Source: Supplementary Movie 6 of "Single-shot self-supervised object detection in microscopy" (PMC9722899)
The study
The authors develop LodeSTAR, a neural network that learns to locate microscopic objects from one unlabelled image of a single object, and test it on simulated and experimental images.

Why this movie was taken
It tests the method on large cells with complex internal structure. The cells are Noctiluca scintillans, single-celled dinoflagellate plankton (400–1500 µm), isolated from the Swedish west coast and cultured with the alga Dunaliella tertiolecta as food. They are unstained and imaged by inline holographic microscopy (632 nm LED, camera at 10 frames per second), so the picture is greyscale with no fluorescent marker. Here the images were downsampled threefold before training and analysis (training crop 50 × 50 px). Green circles are drawn by the software at the positions it reports; they are not part of the sample. The sample frames show one panel labelled "Detections"; the supplement also mentions a score map, which is not visible in them. The printed clock runs from 32.00 to 39.60 s, about 0.2 s per frame. No scale bar.

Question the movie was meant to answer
Where does the software place its detections relative to the cells, and how consistently from frame to frame?

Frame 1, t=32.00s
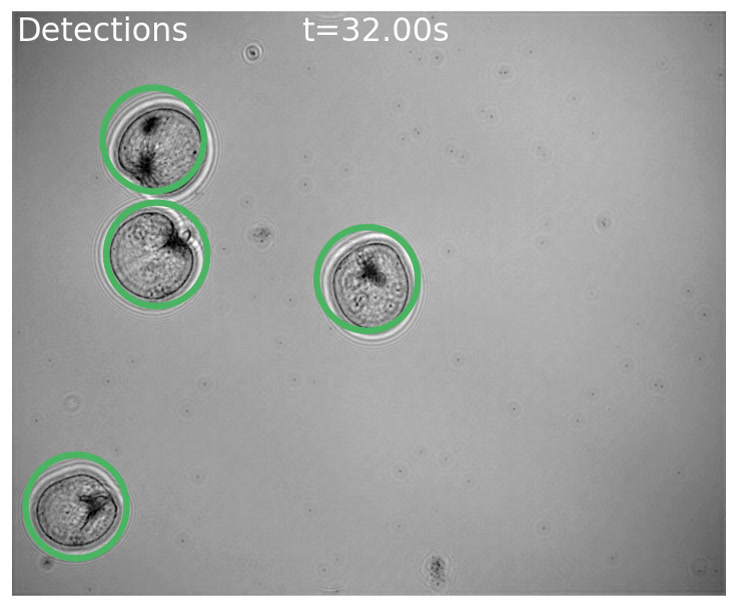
Each Noctiluca is a single giant cell, mostly vacuole, with its cytoplasm gathered beside the mouth-like cytostome and sent out as thin strands to a peripheral layer. From other work, the nucleus lies in that mass, ion regulation in the vacuole makes the cell buoyant, and a sticky tentacle brings prey to the cytostome for engulfment. Without stain, light absorbed and scattered by the cell makes the contrast, so dense cytoplasm looks dark.

Four rounded cells are present, all apparently intact. One of the two closely neighbouring cells is indented where its dense cytoplasm meets the surface, probably the oral groove, and the small loop outside may be its tentacle. Its neighbour holds two dense masses, one with radiating strands; this could be early binary fission, or one mass could be a food vacuole. The scattered specks are probably Dunaliella, with a few larger clumps of algae or debris.

The test is whether one detection stays with each whole cell despite this lopsided interior. Every cell now carries one, and the specks and clumps carry none. The detections sit 5–8% of a diameter from the cell centre in three cells but about a sixth of a diameter away in the two-mass cell. In that cell, the indented cell and the isolated one nearest them, they lean toward the dense cytoplasm. Consistency cannot be judged from one frame.

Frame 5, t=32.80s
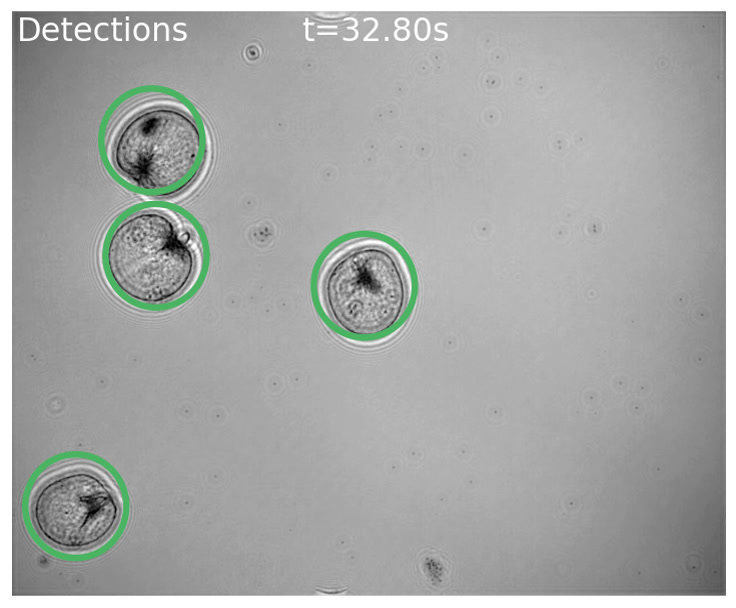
The isolated Noctiluca is being carried along whole: within 0.8 s it moves roughly a tenth of its diameter, while keeping its rounded outline and its vesicle pattern, with almost no turning. From other work, Noctiluca is a poor swimmer with a reduced flagellum, so this is probably passive drift. A small clump of algae far from it moves the same way, while the other three cells shift by only 1–3% of a diameter, so the current is uneven or differs with depth. The specks rearrange in many directions, which supports their being swimming Dunaliella.

The cell farthest from the pair is flexing a thin appendage inside a still outline. A filament rooted in its dense cytoplasm unfolds until it reaches the surface at 32.40 s, about a third of a diameter long, curls at 32.60 s and is folded again at 32.80 s. This is probably its tentacle or flagellum; no prey is caught. The two-mass cell shows no furrow. A bright fringe grows at the field edge, probably another cell arriving.

Each cell keeps one detection and no specks gain any. Those on the three slow cells keep their offsets, while the drifting cell's follows it overall but slips about 6% of a diameter against the drift at 32.60 s.

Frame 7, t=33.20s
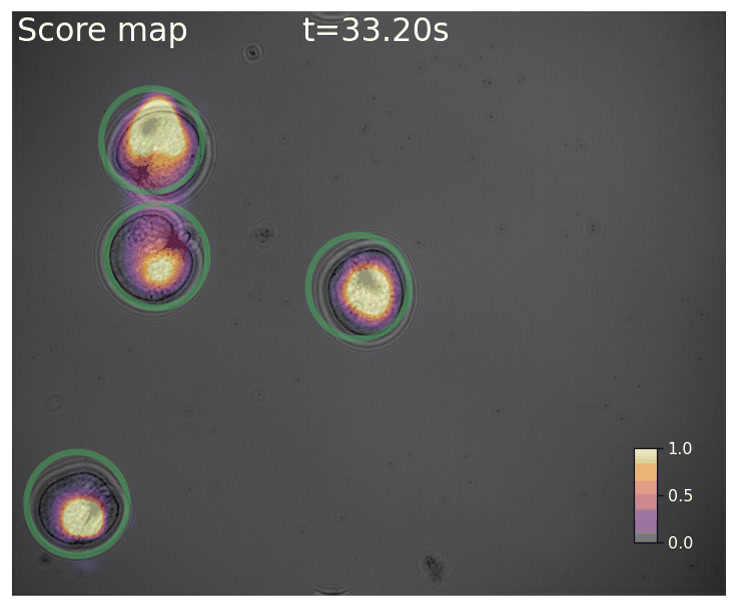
The isolated Noctiluca's drift has almost stopped and the paired cells barely move, but the farthest cell has begun to drift, by about 4% of a diameter in 0.4 s. Uneven currents fit this better than sustained swimming. The fringe at the field edge keeps widening, as if another cell were being carried in. The new signal inside the cells is the software's score, not a physiological response.

High scores fill much of the isolated cell, but in the indented cell they concentrate in the vacuolar region away from the dense cytoplasm at the groove. In the two-mass cell they cover the half around one mass and spill past the cell edge, while the radiating mass gets intermediate scores, looking lower because its dark cytoplasm shows through the map. So dense cytoplasm alone does not attract high scores. Specks and clumps score near zero, and the weak bridge between the two neighbours does not merge their detections.

The isolated cell's detection slides about 7% of the cell's diameter between 32.80 and 33.00 s while the cell hardly moves, so part of its offset is jitter. The two-mass cell's larger offset persists.

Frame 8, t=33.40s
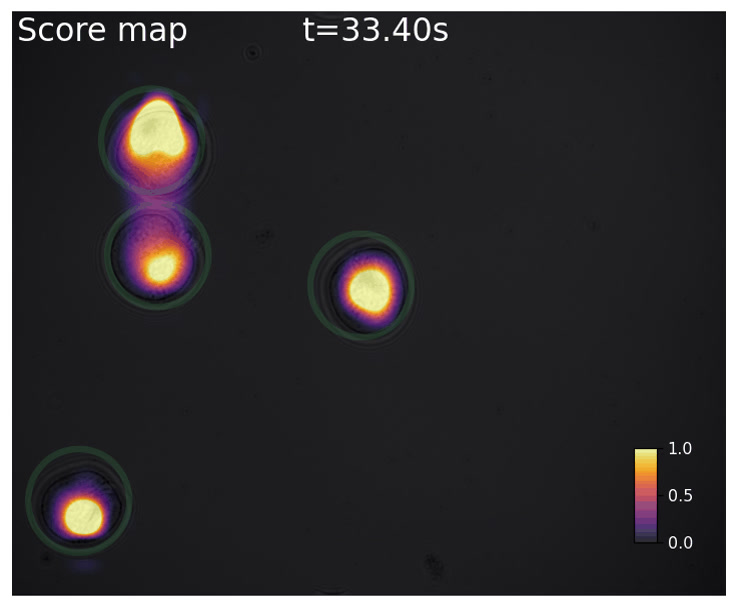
The Noctiluca are picking up drift again, unevenly. In 0.2 s the farthest cell moves about 4% of its diameter and the isolated cell about 2.5%, both along the same diagonal, which reverses the isolated cell's earlier course; the indented cell moves less and the two-mass cell hardly at all. All stay intact, and such mostly vacuolar cells moving with the water fit passive suspension. The interval is too short to show feeding or division. The specks fade because the score map is now drawn more opaquely, not because algae left.

Scores are intermediate and smooth at the radiating mass, about half the maximum, as they are near the indented cell's groove. The strongest scores still cover only part of each cell, and the bridge between neighbours remains weak.

Each cell keeps one detection. Those on the isolated cell and the farthest cell shift by 3–5% of a diameter, in the direction the cells themselves move, so this is mostly tracking rather than jitter. Both sit off the score peak. Probably the software pools position estimates from across the cell, so the peak alone does not fix the position.

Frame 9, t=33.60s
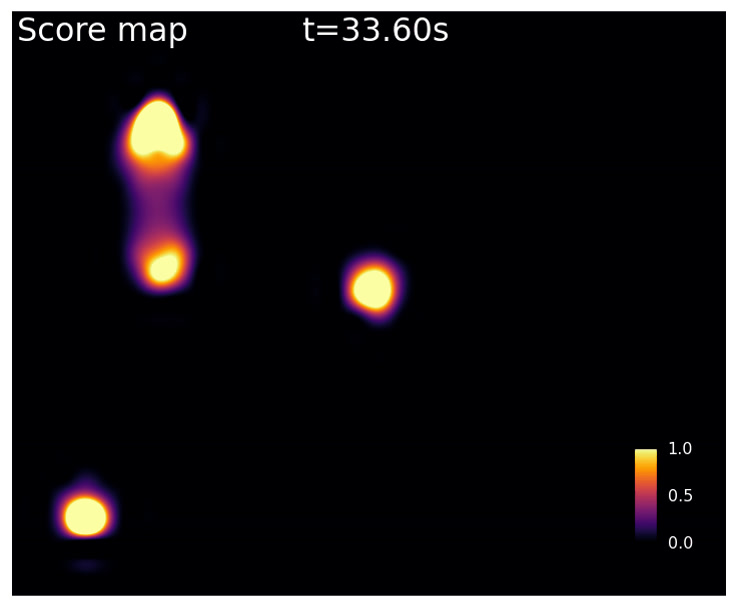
The Noctiluca themselves can't be followed here, because the fully opaque score map hides cells, algae and detection circles. The peaks of the isolated cell and the farthest cell go on shifting along the same diagonal, by roughly 3–6% of a cell diameter in 0.2 s, so the drift that had just resumed is probably continuing. The two-mass cell's peak stays put.

With the cell image gone, the notch in the two-mass cell's peak, on the side facing its neighbour, remains, so it belongs to the score rather than to dark cytoplasm showing through. Scores fall smoothly from there and run on at about 0.3 into the indented cell, with no sharp minimum where the two cells meet. This low bridge is thus no evidence of cytoplasmic continuity or division; it probably reflects the network viewing both cells together. Two separate peaks still represent the pair, and specks score near zero, but whether the detections hold their positions can't be checked in this frame.

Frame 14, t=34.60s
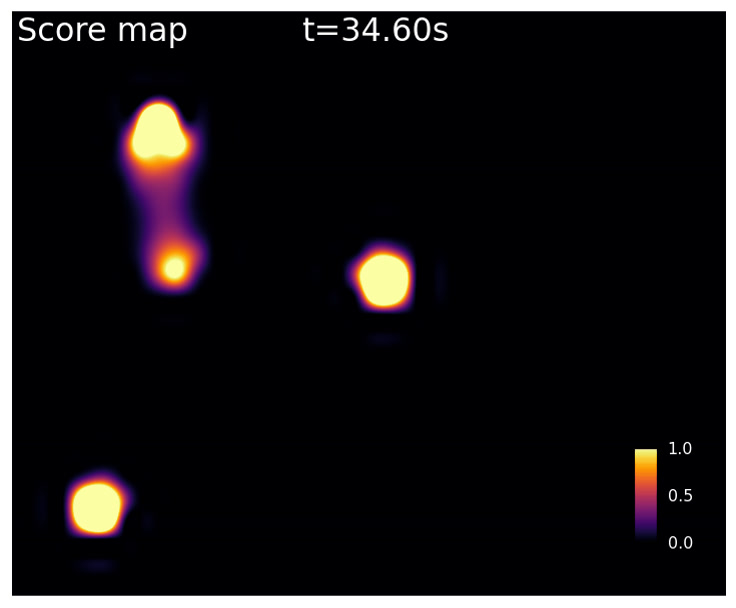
Three of the four Noctiluca are probably drifting again, carried by the water, though with the cell image hidden only their score peaks can be followed. Over 1 s the isolated cell's peak and that of the cell farthest from the pair advance gradually in nearly the same diagonal direction, each by almost a quarter of its spot width. The indented cell's peak slips sideways the same way. This shared motion suggests a broader flow than the local current I proposed earlier. The two-mass cell's peak stays almost still, perhaps held by contact or in slower water.

The indented cell's top-scoring core shrinks and rounds progressively, while the farthest cell's expands. Slow turning or a change in depth could cause both; neither shows a change in cell volume. The isolated cell's core shrinks and rebounds within 0.4 s, which is probably network variability. Four separate peaks persist, the weak bridge tilts with the indented cell, and algae still score near zero.

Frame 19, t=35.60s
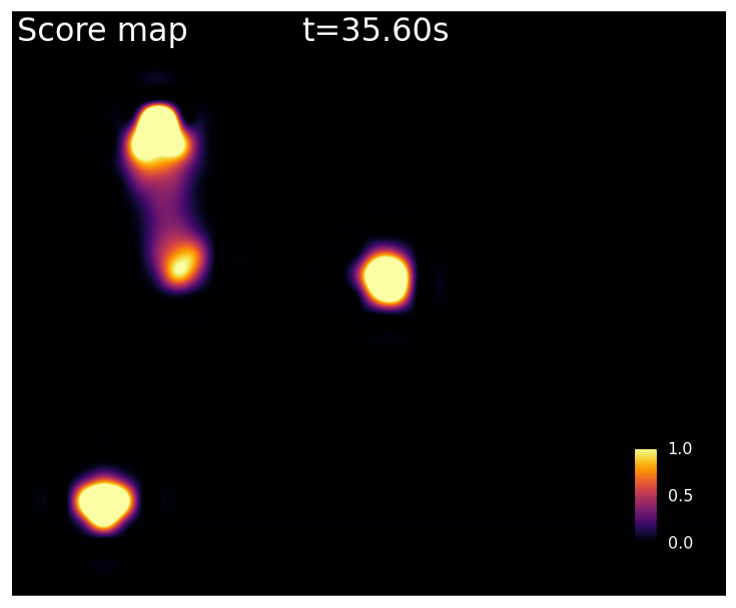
Two Noctiluca are probably still drifting passively, but no longer together with the isolated cell. The score peaks of the indented cell and the cell farthest from the pair each advance by roughly an eighth of their spot width over 1 s, while the isolated cell's barely moves and the two-mass cell's stays nearly in place. This weakens my earlier suggestion of a broad shared flow; uneven currents, or cells at different depths, fit better.

The farthest cell's core changes progressively from squarish to tapered, and its earlier expansion stops. The indented cell's core shrinks further and stretches obliquely. Both cells may be turning and presenting their lopsided cytoplasm differently, but small shifts across the network's sampling grid could do the same, and the isolated cell's core again fluctuates with little movement. Neither change shows real deformation or feeding.

Four peaks persist, with the pair still linked only by a weak bridge, but detection positions remain hidden.

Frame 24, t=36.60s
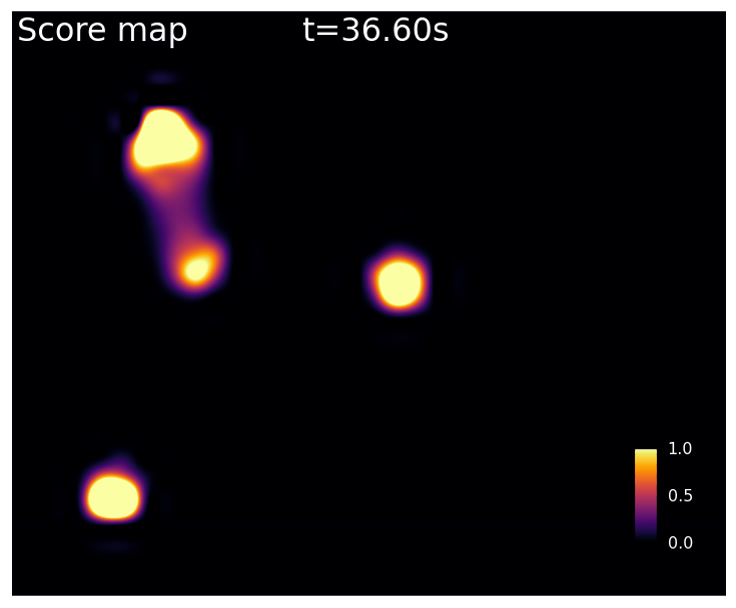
All four Noctiluca are probably being carried passively in one common sideways direction, so the broad shared flow I set aside last time regains support. Over 1 s the score peaks of the indented and isolated cells advance by about a fifth to a quarter of their spot width, and the farthest cell's by somewhat less. The isolated cell speeds up mainly after about 36 s. The two-mass cell shifts least but clearly moves: in the companion movie of these same cells, where the score marks the dense cytoplasm, its radiating mass advances about two-thirds as far as the other cells. That weakens my idea that contact holds it still. Across the shared direction the farthest cell diverges from the other three, so the flow is not uniform; depth or local currents could explain this.

The farthest cell's tapered core flattens back toward a squarish form, the indented cell's shrinking reverses slightly, and the notch in the two-mass cell's core fills in. Such reversals, over roughly a second, fit drift across the network's sampling grid better than steady turning, and cannot be read as deformation, feeding or division. Four peaks stay separate and the weak bridge tilts as the pair's spacing shears; detection positions remain hidden.

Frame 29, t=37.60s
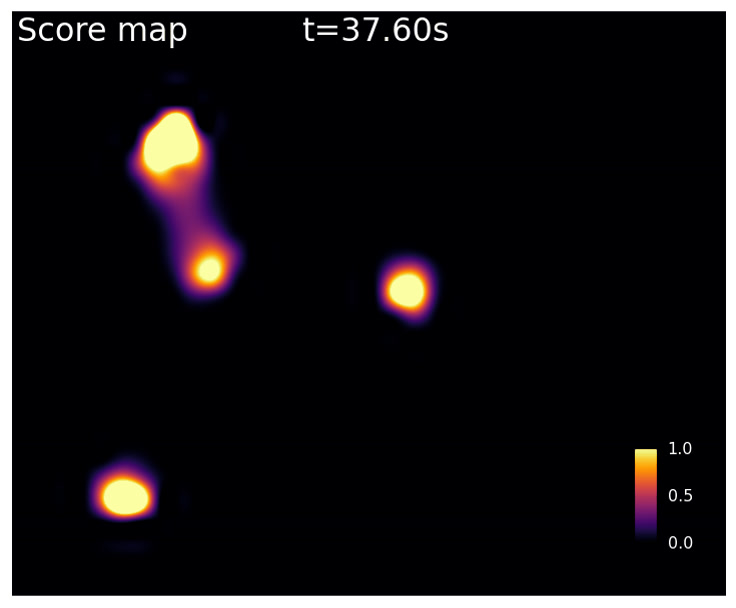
The Noctiluca are probably still being carried passively. Over 1 s the score peaks of the indented cell and the farthest cell advance steadily, by about a fifth of a spot width, in broadly the same sideways direction. The two-mass cell keeps moving with them: its core's tip and the weak bridge shift, though the core's far edge stays put, and its dense cytoplasm, marked in the companion movie of these cells, travels about two-thirds as far as the other cells'. That further weakens the idea that contact holds it. The isolated cell takes a diagonal path and slows in the last 0.4 s, so the flow is shared but uneven, perhaps with depth.

The isolated and indented cells' cores shrink together at 36.8 s and recover by 37.0 s. Two separate cells are unlikely to change physiologically in step, so a frame-wide imaging or scoring effect is more likely. The two-mass cell's core narrows more gradually and its notch returns, which could be slight turning or the sampling grid, but is not evidence of division. Four peaks persist; detection positions remain hidden.

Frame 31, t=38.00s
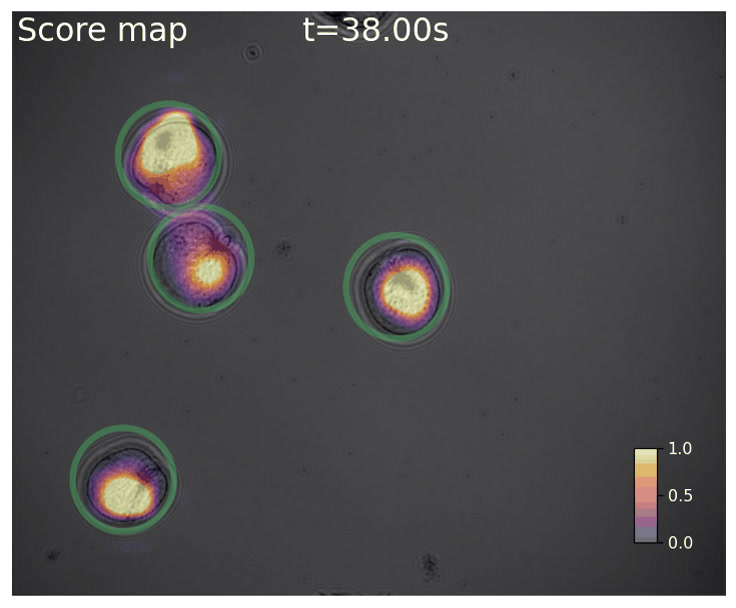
The Noctiluca come back into view as the score map turns transparent, and all four are intact and still rounded, so the long hidden stretch brought no division or gross deformation. Their score peaks barely move over 0.4 s, so passive drift has probably slackened. The two-mass cell still has both masses and no visible furrow. Its indented neighbour keeps the groove and the small loop, with no sign of prey capture. Separate outlines now show the weak score bridge crossing the gap between two distinct cells. A further dark-rimmed body, probably a fifth Noctiluca, now reaches in at the field edge where a bright fringe grew earlier, and carries no detection.

The dense cytoplasm lies under the strongest scores in the isolated cell and for one mass of the two-mass cell, but outside them in the indented and farthest cells, so it does not set the peak alone.

Each of the four has one detection and the algae have none. Detections sit about a tenth of a diameter off-centre; the isolated cell's lies opposite its score peak. Over the last 0.2 s they shift by only a few percent. All four offsets now share a component, pointing to some software bias besides lopsided cytoplasm. They are not fixed, though: since the start the two-mass cell's lean has shrunk, and those of the indented and farthest cells have changed by several percent of a diameter.

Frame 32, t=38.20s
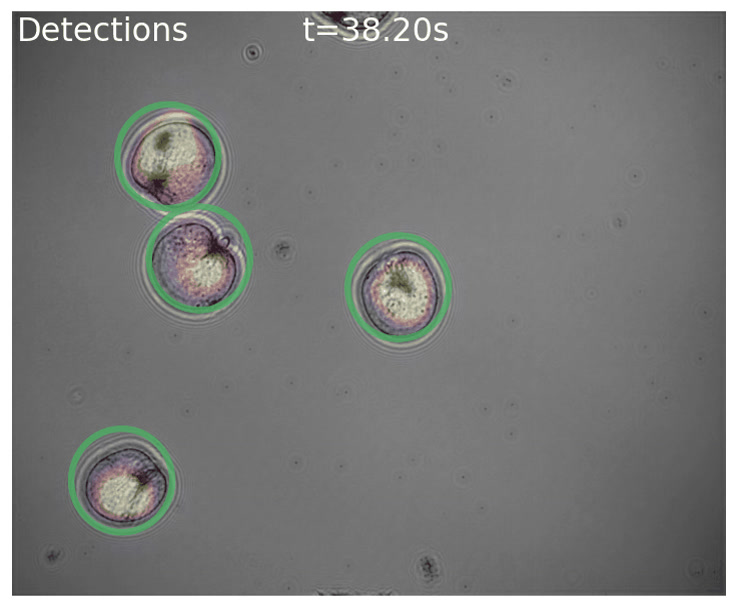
The Noctiluca are still being carried gently: three of the four shift by about 2% of a diameter in 0.2 s and the isolated cell by nearly 5%, all the same way. Two of the larger clumps, which cannot swim as units, edge along too, which supports water movement over flagellar swimming. No cell changes shape or captures prey.

As the score map fades, thin strands can be seen between the two-mass cell's masses, and its radiating mass reaches the surface. That fits the main cytoplasm near the cytostome, making the other mass more likely a food vacuole than a sign of division, though this remains a guess.

Each whole cell keeps one detection. Those of the two-mass, indented and farthest cells travel with them, while the isolated cell's moves slightly against its drift, so its placement relative to the cell changes by about 6% of a diameter in this one step. The body cut off by the field edge, probably a fifth Noctiluca, still has no detection, and the algae have none.

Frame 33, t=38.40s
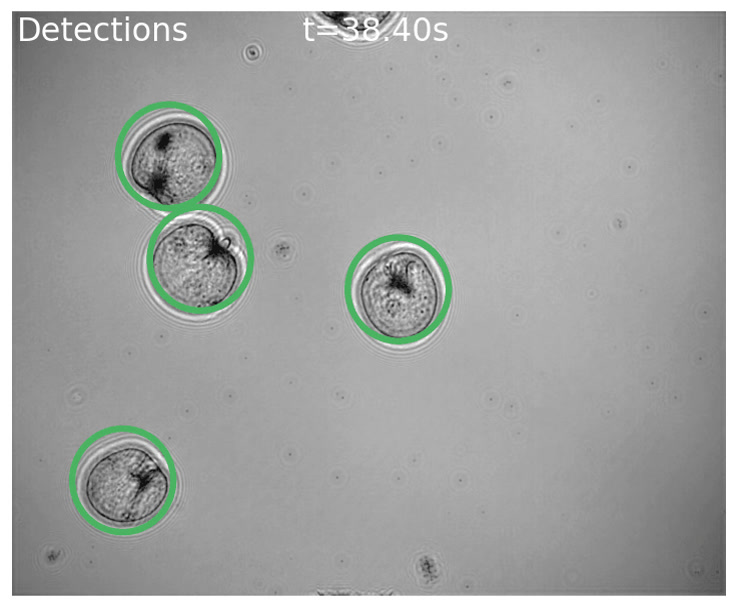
The Noctiluca are still drifting passively and slowly, by about 1–2% of a diameter in 0.2 s, with outlines and dense cytoplasm unchanged. Single specks dart up to about a tenth of a cell diameter in differing directions while the larger clumps barely move, which again suggests swimming Dunaliella rather than flow.

With the score map gone, the isolated cell shows strands radiating from its dense cytoplasm beside a curved hook. The hook was absent at 32.0–32.8 s and has lengthened since 38.20 s, so it is probably a moving appendage, the tentacle or flagellum seen nearly face-on, rather than the oral groove. The farthest cell's thin filament is also visible again, reaching faintly toward its surface. The indented cell's loop is unchanged, and no prey is being engulfed.

Each whole cell keeps one detection, moving only 1–3% of a diameter. All four sit off-centre toward the same side of the image, but the farthest cell's also lies away from its dense cytoplasm, so a shared software offset explains the lean better than cytoplasm alone. The edge-cut cell remains undetected; the fringes directly opposite it are probably a processing wraparound, not a sixth cell.

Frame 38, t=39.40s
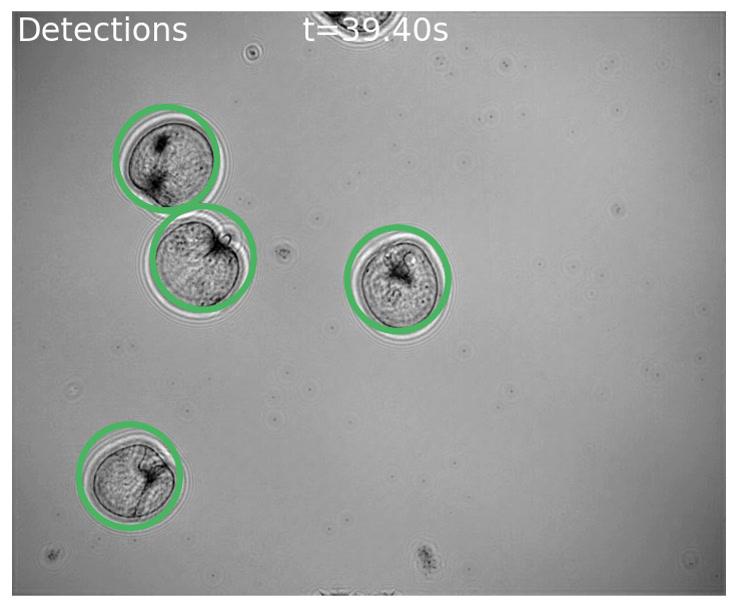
The Noctiluca are still drifting passively, but each on its own path. The isolated cell and the farthest cell each travel roughly a tenth of a diameter, mostly in the first 0.6 s, then slow. The paired cells shift by only about 3% in opposite sideways directions, so they slide past each other rather than moving as a joined unit. A large clump below the isolated cell moves the same way as that cell, while other clumps barely move, which fits uneven local currents better than the shared flow I favoured earlier.

Two cells are meanwhile moving appendages. The farthest cell's filament, rooted in its dense cytoplasm, extends at 38.60 s, crosses the cell outline at 38.80 s, is curled back at 39.00 s and is extended again by 39.20–39.40 s. The isolated cell's hook changes shape at almost every step while its vesicles keep their pattern. Whole-cell turning would shift the vesicles too, so these are probably tentacles or flagella lying over the cells in this view. The indented cell's loop and both masses are unchanged, with no feeding or division.

Each whole cell keeps one detection, which follows its drift with its offset preserved to about 2–3% of a diameter, unaffected by the moving appendages. The edge-cut cell and algae remain undetected.

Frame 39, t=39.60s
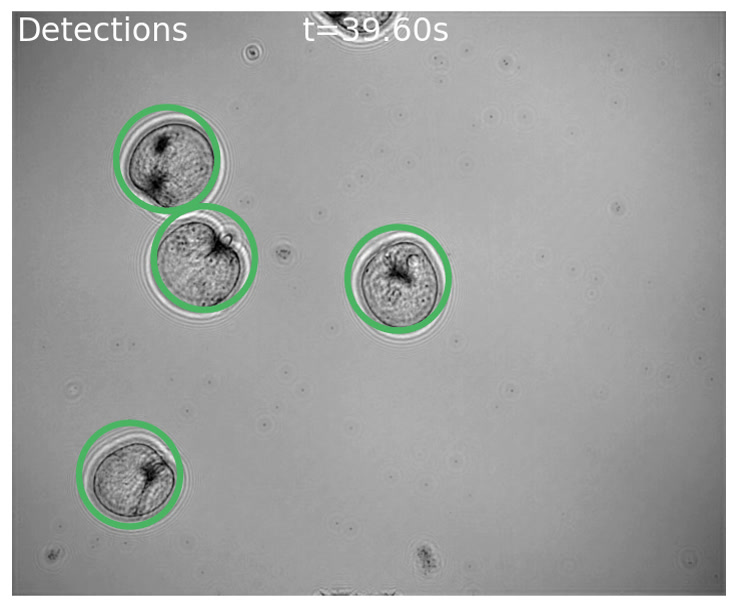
The Noctiluca remain intact and suspended, and drift has nearly stopped: no cell moves more than about 1–2% of a diameter. The farthest cell folds its extended filament back within 0.2 s, leaving a compact fan of strands beside the dense cytoplasm, while the outline and the strand to the opposite surface hardly change. This repeats the folding at 39.00 s, so the dense cytoplasm itself has not collapsed; a flexing tentacle or flagellum explains it best. The isolated cell's hook opens and shifts by about 4% of a diameter inside a stationary outline, another step in its repeated movement. Neither cell shows prey capture, so the appendages are moving without any visible feeding.

All four detections follow their cells to about 1% of a diameter, and the isolated cell's and the farthest cell's ignore the appendage movement. Overall, each whole cell in the visible frames has one detection, close to but not exactly at its centre. Offsets hold over most short steps, but differ between the start and the end of the movie in three of the cells. Algae, including the rapidly moving specks, and the edge-cut cell remain undetected.

